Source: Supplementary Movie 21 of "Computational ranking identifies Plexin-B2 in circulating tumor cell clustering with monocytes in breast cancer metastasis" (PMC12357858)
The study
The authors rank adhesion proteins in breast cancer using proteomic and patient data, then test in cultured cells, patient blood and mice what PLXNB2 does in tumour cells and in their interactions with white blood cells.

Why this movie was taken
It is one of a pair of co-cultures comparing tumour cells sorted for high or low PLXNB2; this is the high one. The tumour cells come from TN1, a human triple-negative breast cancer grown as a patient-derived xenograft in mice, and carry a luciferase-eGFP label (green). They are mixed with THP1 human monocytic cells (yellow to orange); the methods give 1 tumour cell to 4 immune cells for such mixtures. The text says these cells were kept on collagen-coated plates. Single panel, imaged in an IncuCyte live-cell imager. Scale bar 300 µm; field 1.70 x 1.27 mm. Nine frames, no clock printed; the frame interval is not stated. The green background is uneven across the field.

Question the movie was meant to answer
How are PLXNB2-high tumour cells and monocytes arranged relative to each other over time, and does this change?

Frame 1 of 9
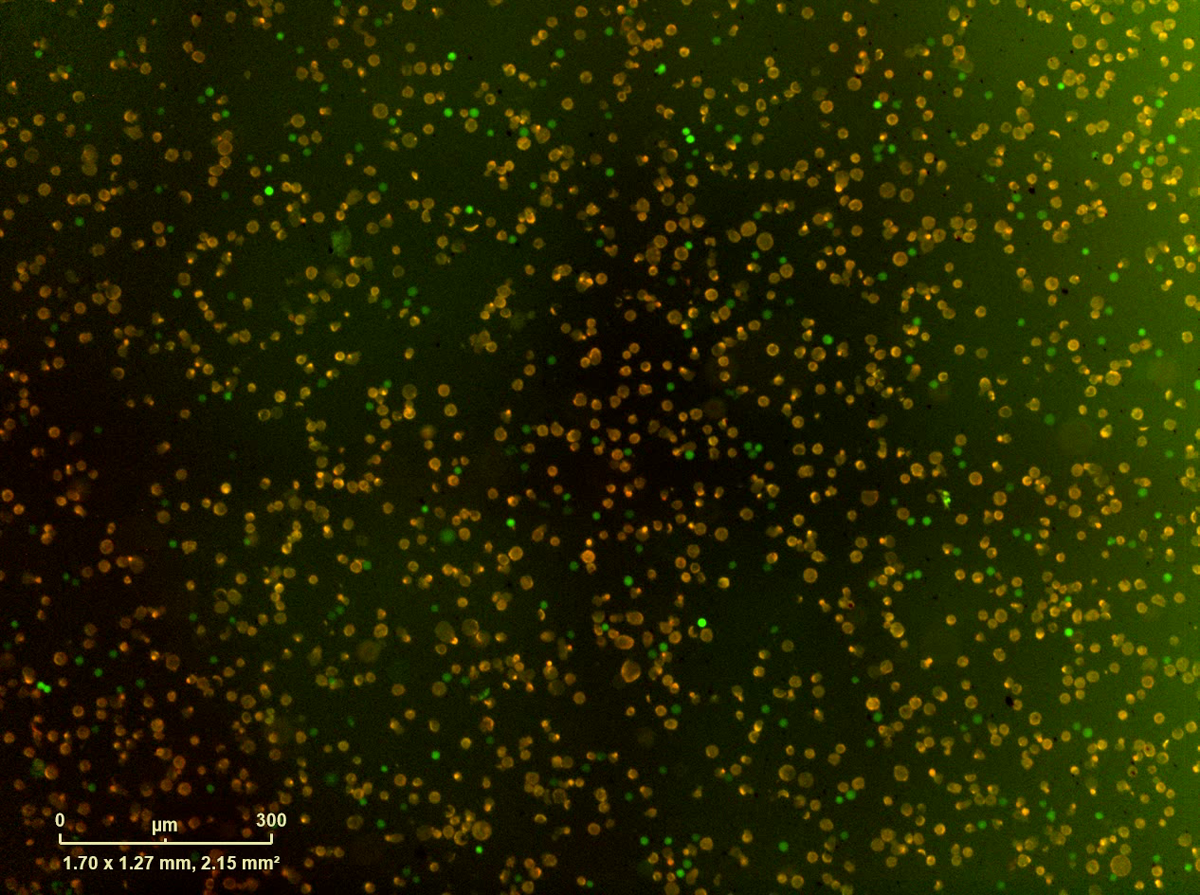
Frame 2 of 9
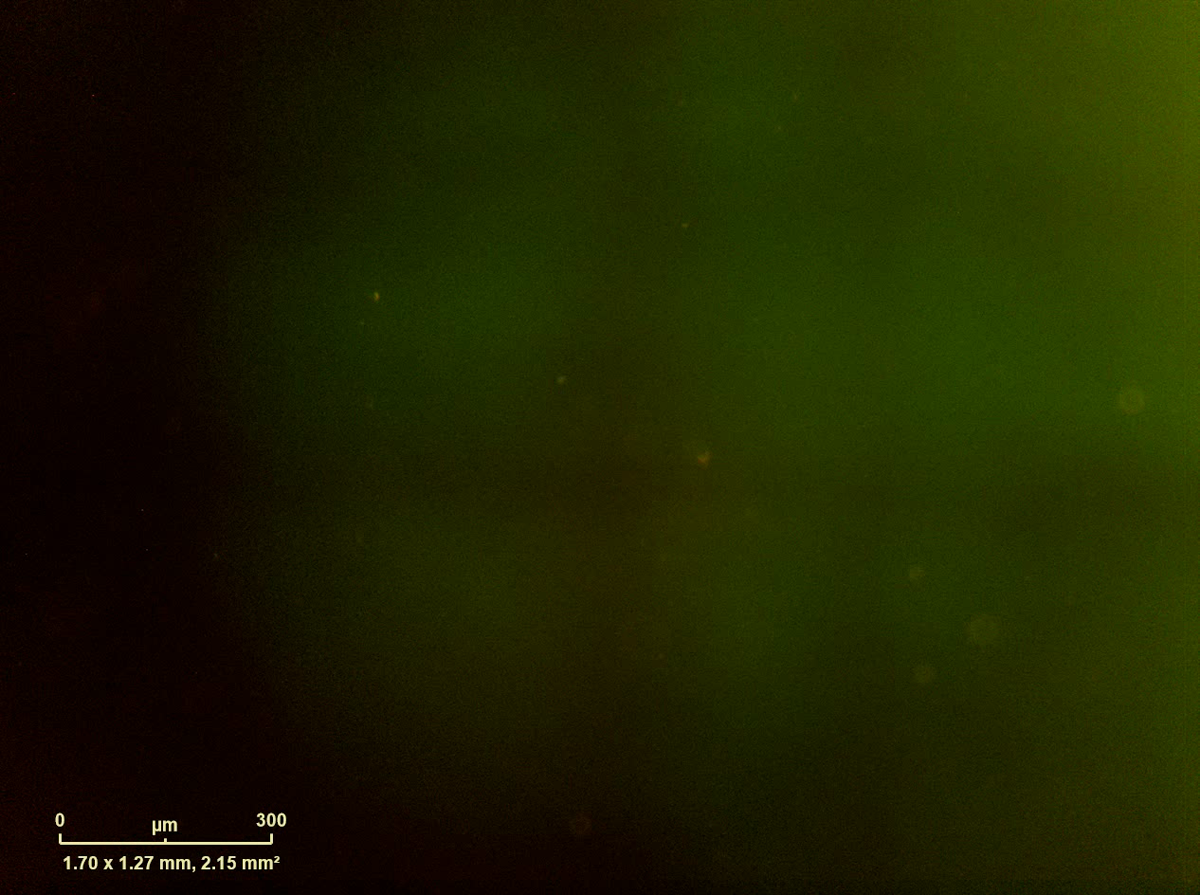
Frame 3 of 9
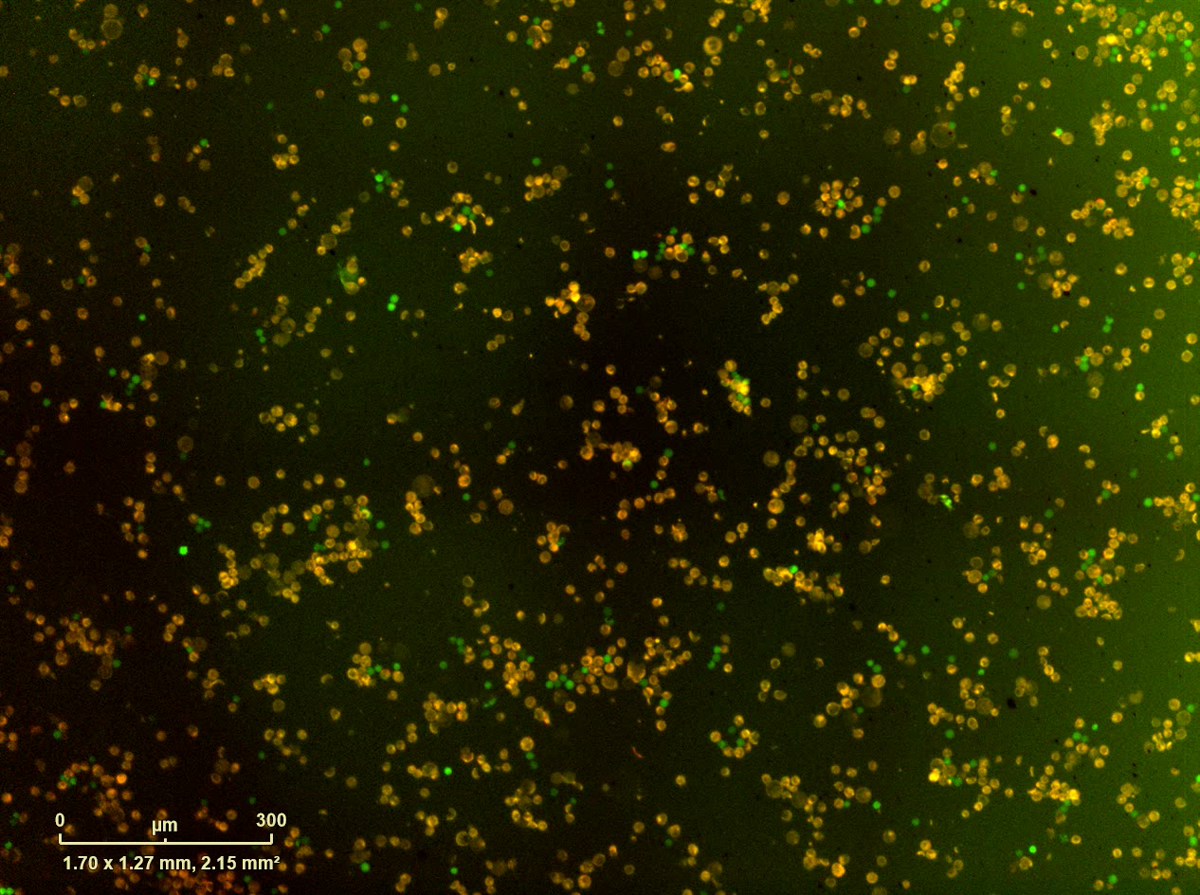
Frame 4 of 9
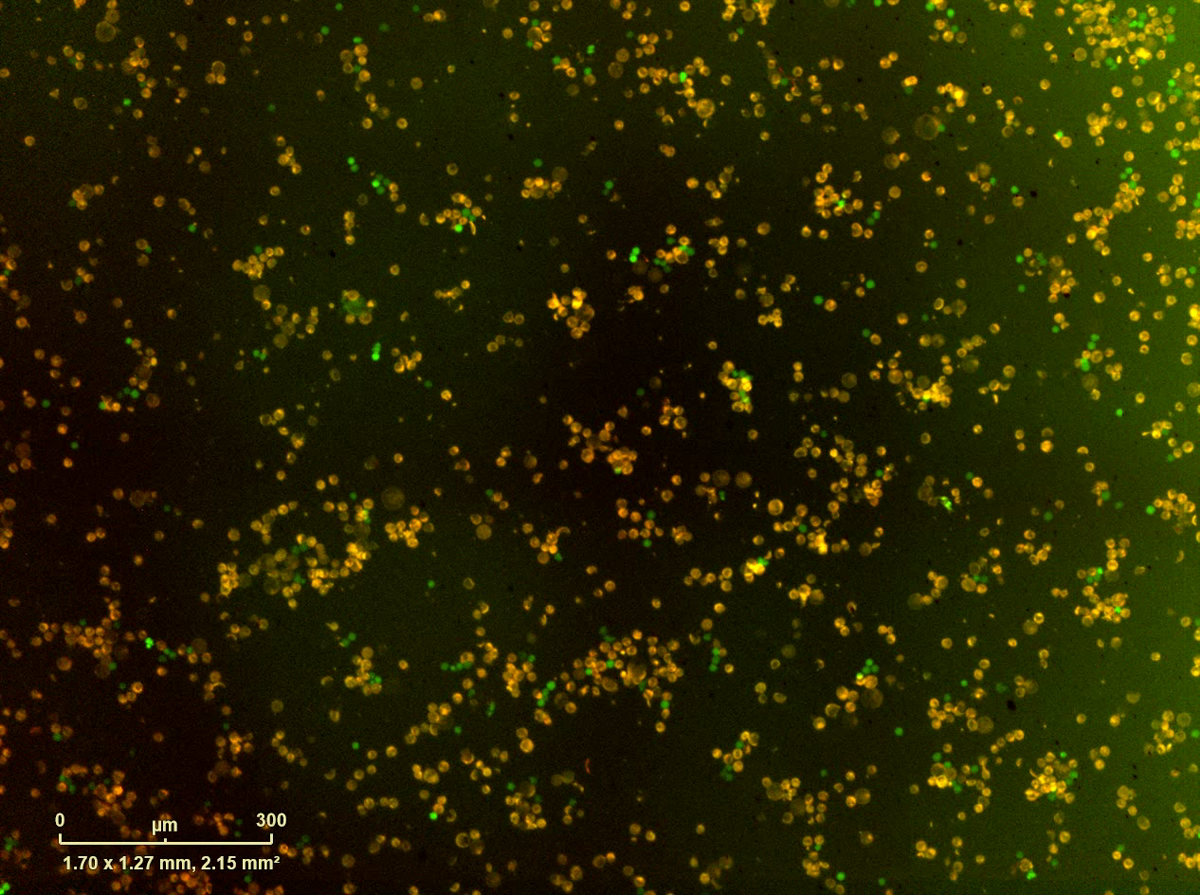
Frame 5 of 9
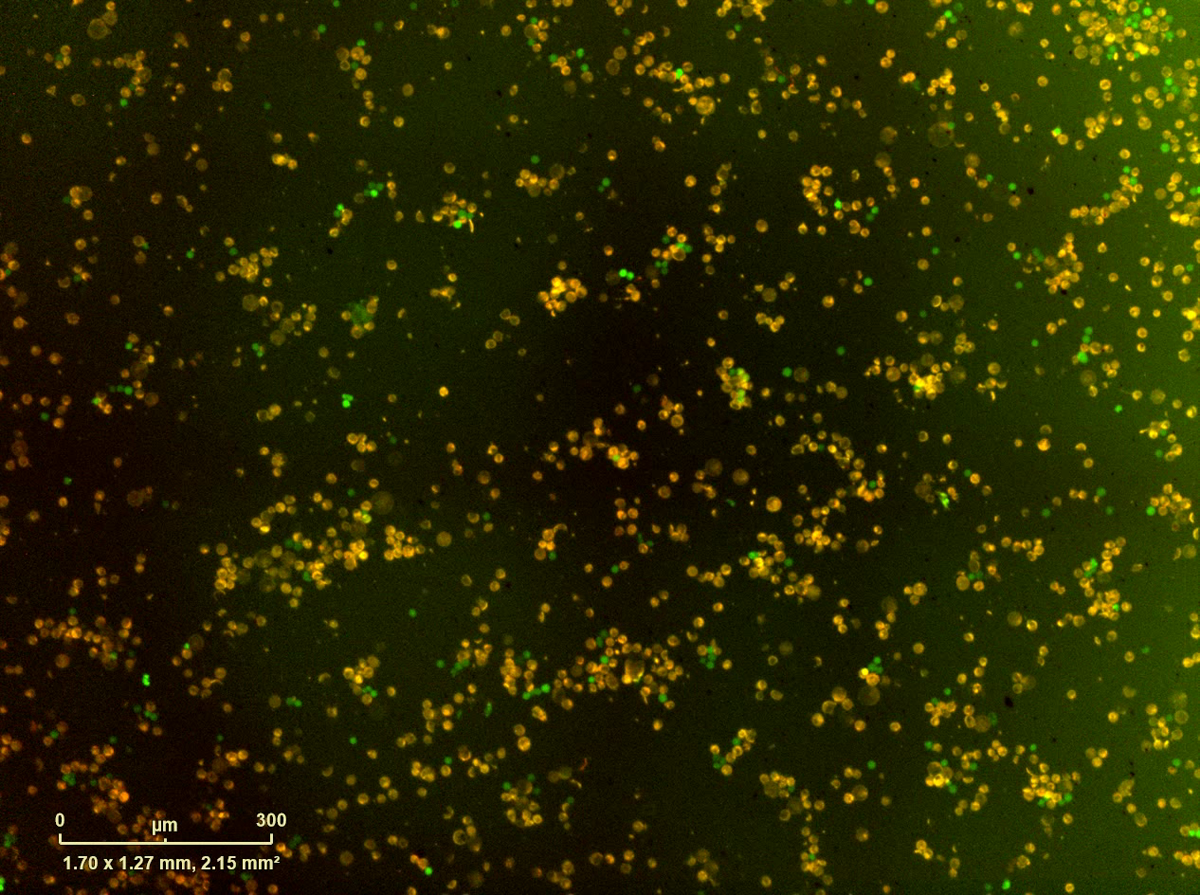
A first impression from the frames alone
Tumour-monocyte contact keeps rising above chance while tumour-tumour contact stays near random. The share of tumour cells with a monocyte within about a cell diameter goes from 60% (frame 1, compatible with chance) to 76% (frame 3), about 80% (frames 4-5) and 86% (frame 8), against roughly 55% expected from random arrangement in frames 3-8. Tumour-tumour contact stays near random. General stickiness or passive crowding of tumour cells should raise both kinds of contact, so the pattern suggests heterotypic selectivity. The rise also continues after the main clustering is over, which suggests that mixed contacts are retained once made. The PLXNB2-low partner reaches only 67% by frame 8. Semaphorin-Plexin-B2 engagement is a plausible cause but is not seen. One field per condition and a higher monocyte density in the high culture limit the claim.

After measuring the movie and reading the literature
Tumour cells join each other and monocytes
In this one co-culture tumour cells do come to touch monocytes more often, but they also touch each other well above chance, so the proposed preference for monocytes mostly reflects touching tumour cells being counted as one.

First, what cannot be tested: there is one field per condition, no replicate well, and no reliable contact lifetimes. The molecular cause is untested here.

The question was whether PLXNB2-high tumour cells choose monocytes over one another. The first half of the observation holds. Tumour cells with a monocyte within about 23 µm go from 148 of 241 in frame 1 to 152 of 197 in frame 3 and 143 of 170 in frame 8, when random placement gives about 0.6 and then 0.4. It survives changes of cut-off, threshold and field, and the gap to the low culture survives thinning of monocytes.

The second half fails. A coarse detector does show tumour-tumour contact near random labelling, but it merged touching green cells. A finer one finds 0.19 of tumour cells touching another in frame 1 and 0.43-0.49 later, and most random crops show separate green cells. With equally fine detectors for both cell types, tumour-tumour pairs are 1.7- to 2.3-fold above shuffled labels in 4 of 4 late frames; tumour-monocyte pairs are at 1.00-1.04 in three of them and 1.11 in frame 8. Shuffling labels only within small blocks changes little. So mixed contact rises because everything clumps, which is the alternative the first reader set aside.

Results against me: the coarse detectors gave a clear mixed excess (z 5.3-6.2 after frame 1). Mixed relative to monocyte-monocyte correlation slightly exceeds 1 in frames 6 and 8. From frame 5 to 8 the tumour-tumour excess falls while the mixed one rises. These leave a small late preference possible.

The late rise is not a gain in contacted cells: they number 152 and then 143, while free ones fall from 45 to 27. Linked contacts mostly persist, but linking is incomplete and favours slow cells.

In 5 of 5 other movies contact with monocytes rises and tumour-tumour pairs end above shuffled labels; mixed pairs do so in 2 of 5, one of them a knockout.

The paper plots larger and more numerous mixed clusters for high cells and shows that PLXNB2-high tumour cells also cluster alone, naming PLXNB2 as a driver of both. My result fits that. What I read has no partner-resolved contact analysis. The claimed selectivity is largely a counting artefact in this field.

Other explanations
1. Heterotypic selectivity of PLXNB2-high cells for monocytes (about 7%). For: mixed excess 1.13-1.25 in high with coarse monocyte detection; gap to low survives monocyte thinning; mixed/random labels ends at 1.11 in high, 0.93 in low. Against: with matched fine detectors it is 1.00-1.04 in frames 3,5,6; tumour-tumour excess is larger in every late frame; both wells rise by about 0.1-0.2 from frame 1 (high 0.93 to 1.11, low 0.84 to 0.93), and one knockout well reaches 1.31.
2. Monocyte density alone (about 3%). Against: thinned high still exceeds low. Effects of seeding density on clustering speed are not excluded.
3. Retention of mixed contacts: not established. Linked cells kept contact in 517 and lost it in 24 steps in high; 214 and 29 in low (sums). Only 54-76% of tumour cells linked in high and 27-49% in low, free cells less often, so rates are biased; tumour-tumour retention was not measured.
4. Late rise from free cells leaving focus or view. For: contacted cells do not increase while free ones drop. Not separable from late recruitment with cells hidden in clumps.
5. The tumour-tumour excess is split cells. Against: only 0.19 (high) and 0.10 (low) in frame 1 with the same detector; few pairs under 7 px; most of 24 random crops show separate round green cells, judged by eye and unblinded, with a few ambiguous.
6. Tumour-tumour excess from uneven seeding or lighting across the field. Against: it persists when labels are shuffled only within 150-px blocks.

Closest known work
PMC12357858 (source, opened): same cultures; larger, more numerous clusters with PLXNB2-high, and PLXNB2 named as driver of both homotypic and heterotypic clustering. Same: tumour cells aggregate with monocytes and with each other. Differs: area and number, not partner-resolved contacts against chance. Left as new: only that partner-resolved count, which is a method check. PMC11809343 (opened, passages): neutrophil-like HL-60 and breast tumour cells form homotypic and heterotypic clusters; other cells and mechanism. PMC12435850 (opened, passages): immune composition of CTC clusters in patient blood. PMC8358026 and PMC12881594 (search summaries only): ICAM1 and hyaluronan/CD44 clustering of triple-negative cells.

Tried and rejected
Random placement as the only null: it calls any clustered mixture selective, so labels were shuffled over observed positions. Coarse tumour detector: merges doublets. Fine tumour with coarse monocyte detector: unequal resolution left an apparent mixed excess of 1.13-1.25 in high after frame 1, which fell to 1.00-1.11 with matched detectors. Pair correlation at 9-18 px: avoids overlap bias but drops tumour doublets at 8-9 px. Monocyte density, edge lighting and field-scale unevenness as causes. Lifetimes by tracking: too biased. A check returned nothing and was rerun. The fine monocyte detector was not checked by eye and may split some large monocytes.

